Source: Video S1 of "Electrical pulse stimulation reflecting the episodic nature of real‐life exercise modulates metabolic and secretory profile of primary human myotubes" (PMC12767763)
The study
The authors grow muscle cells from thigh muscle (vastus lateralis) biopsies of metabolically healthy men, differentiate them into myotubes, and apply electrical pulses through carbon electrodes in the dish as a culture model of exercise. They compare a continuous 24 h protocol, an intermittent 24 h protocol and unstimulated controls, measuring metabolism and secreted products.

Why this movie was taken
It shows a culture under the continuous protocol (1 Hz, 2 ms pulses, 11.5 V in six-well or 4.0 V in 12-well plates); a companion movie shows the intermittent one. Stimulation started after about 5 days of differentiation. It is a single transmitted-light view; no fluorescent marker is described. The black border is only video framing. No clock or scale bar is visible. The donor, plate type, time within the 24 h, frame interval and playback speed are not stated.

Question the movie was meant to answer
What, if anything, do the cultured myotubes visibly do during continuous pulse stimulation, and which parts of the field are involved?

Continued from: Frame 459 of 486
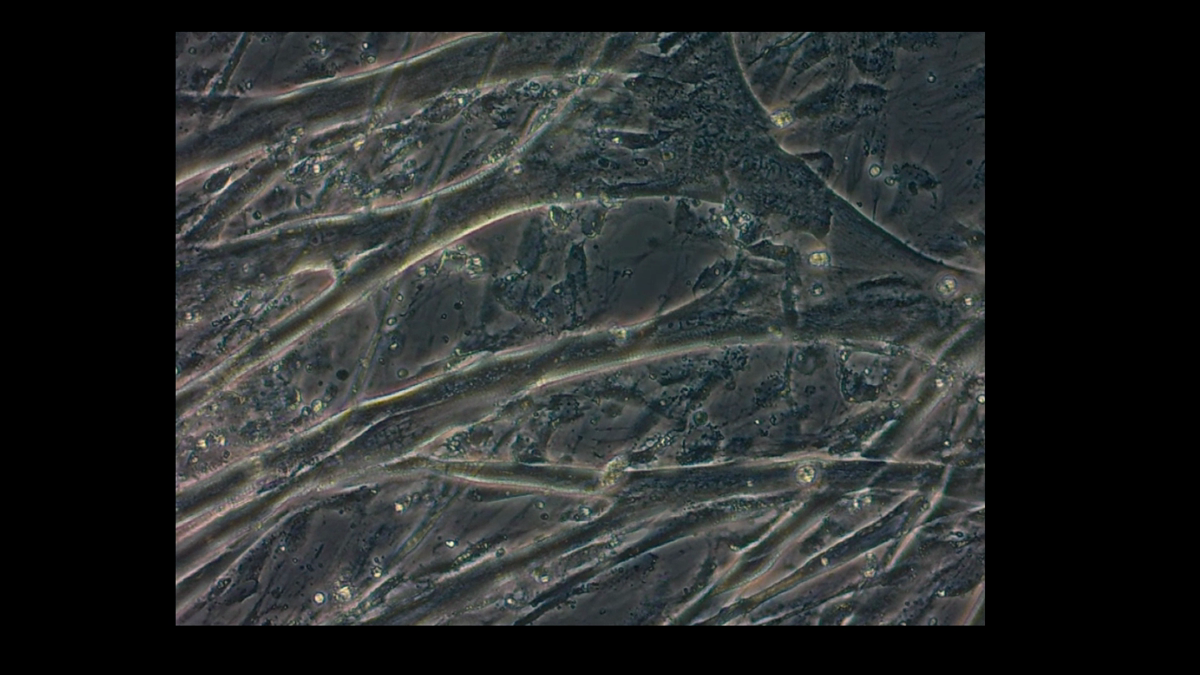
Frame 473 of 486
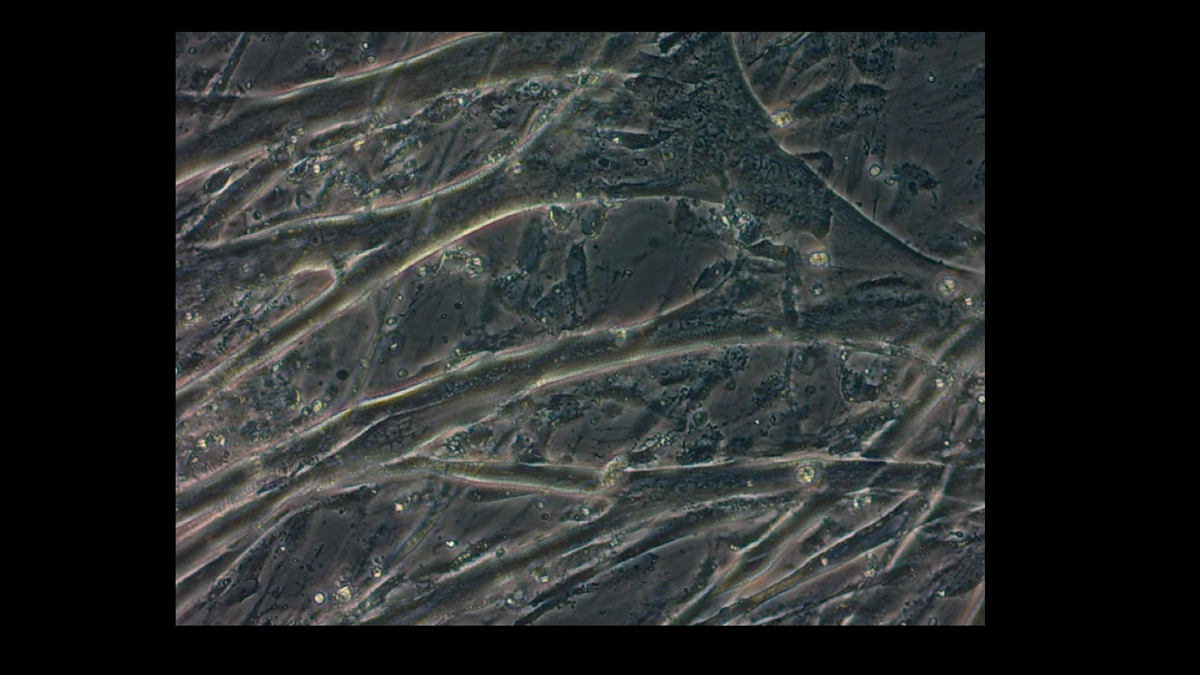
No twitch appears here, but this does not show that the myotubes have stopped. A beat would have been due at about frame 462, about 28 frames after the last, and nothing in the field moves at all: the arm, the sheet, the lower myotube and even the loose bodies that had been creeping stay exactly where the last shift left them. Living cells and loose debris would not all stop together, so the movie is probably holding one last image.

The junction where the upper central myotube meets the broad sheet is therefore seen only at rest or at one moment of a beat, and its stillness says nothing about load between the two. Whether the pulses were still running, and whether the cells were still answering them, cannot be judged from these frames.

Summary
The electrodes replace the motor nerve: in muscle generally, each pulse depolarises the membrane, calcium leaves the sarcoplasmic reticulum, sarcomeres shorten, and SERCA restores rest. These myotubes are cross-banded, and they beat. They twitch together 16 times between frames 6 and 434, every 27 to 31 frames (mean 28.5). At one pulse per second, playback is close to real time. Each twitch rises within about three frames and is half undone six to nine frames after onset, with nearly full relaxation before the next. The arm beside the upper central myotube moves most, by about a twentieth of that cell's width, and the size does not fall. Ends of the two central myotubes draw together, so this is contraction and not a moving dish. There is no sustained contraction or visible damage. Loose bodies creep independently of the beat. The whole-field shifts at the start, near frame 372 and at frames 445 to 457 are probably stage or focus disturbances, and from about frame 458 the movie appears to hold one image.

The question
Yes. The myotubes make small, regular, synchronous twitches at a rate that fits 1 Hz pulses. Most of the field moves at each beat: the two central myotubes, the arm, the broad sheet and the parallel myotubes below, with thin and flat cells nudged along. The sparsely covered area beyond the sheet barely moves. Movement does not show which cells pull; the two central myotubes are the clearest, because their ends converge. In the companion movie of intermittent stimulation, similar twitches come only every 150 frames, with stillness between them, which supports a response to pulses. There is no pulse marker or unstimulated control, so pacing is still inferred. Video compression is unlikely to explain it, because the movement differs in direction from place to place, reverses, and is absent in the gaps.

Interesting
1. The pull is uneven. In the upper central myotube, the middle segment shortens by less than one per cent and its two borders move apart, the stretch far from the sheet lengthens slightly, and the sheet is carried almost as one piece. Stronger segments may be stretching weaker ones. I am sure of the directions, less sure of the strains. Calcium imaging with α-actinin staining would show where force arises.

2. Several loose bodies drift while the cells stay. The one on the upper central myotube crosses about a third of that cell's width between frames 33 and 346, toward its upper border, and another on the lower myotube goes the same way; a third, elsewhere, goes differently. The upper one moves as much between beats as during them, so twitches probably do not drive it. Flow, settling or surface transport are guesses. Compare pulses on and off, with added beads.

3. The beat keeps its size over all 16 twitches, suggesting that calcium recovers between pulses. This is notable, because in one study human myotubes raised calcium when stimulated but did not contract [PMC4545874]. Test with longer recordings, calcium imaging, and contraction or SERCA inhibitors.

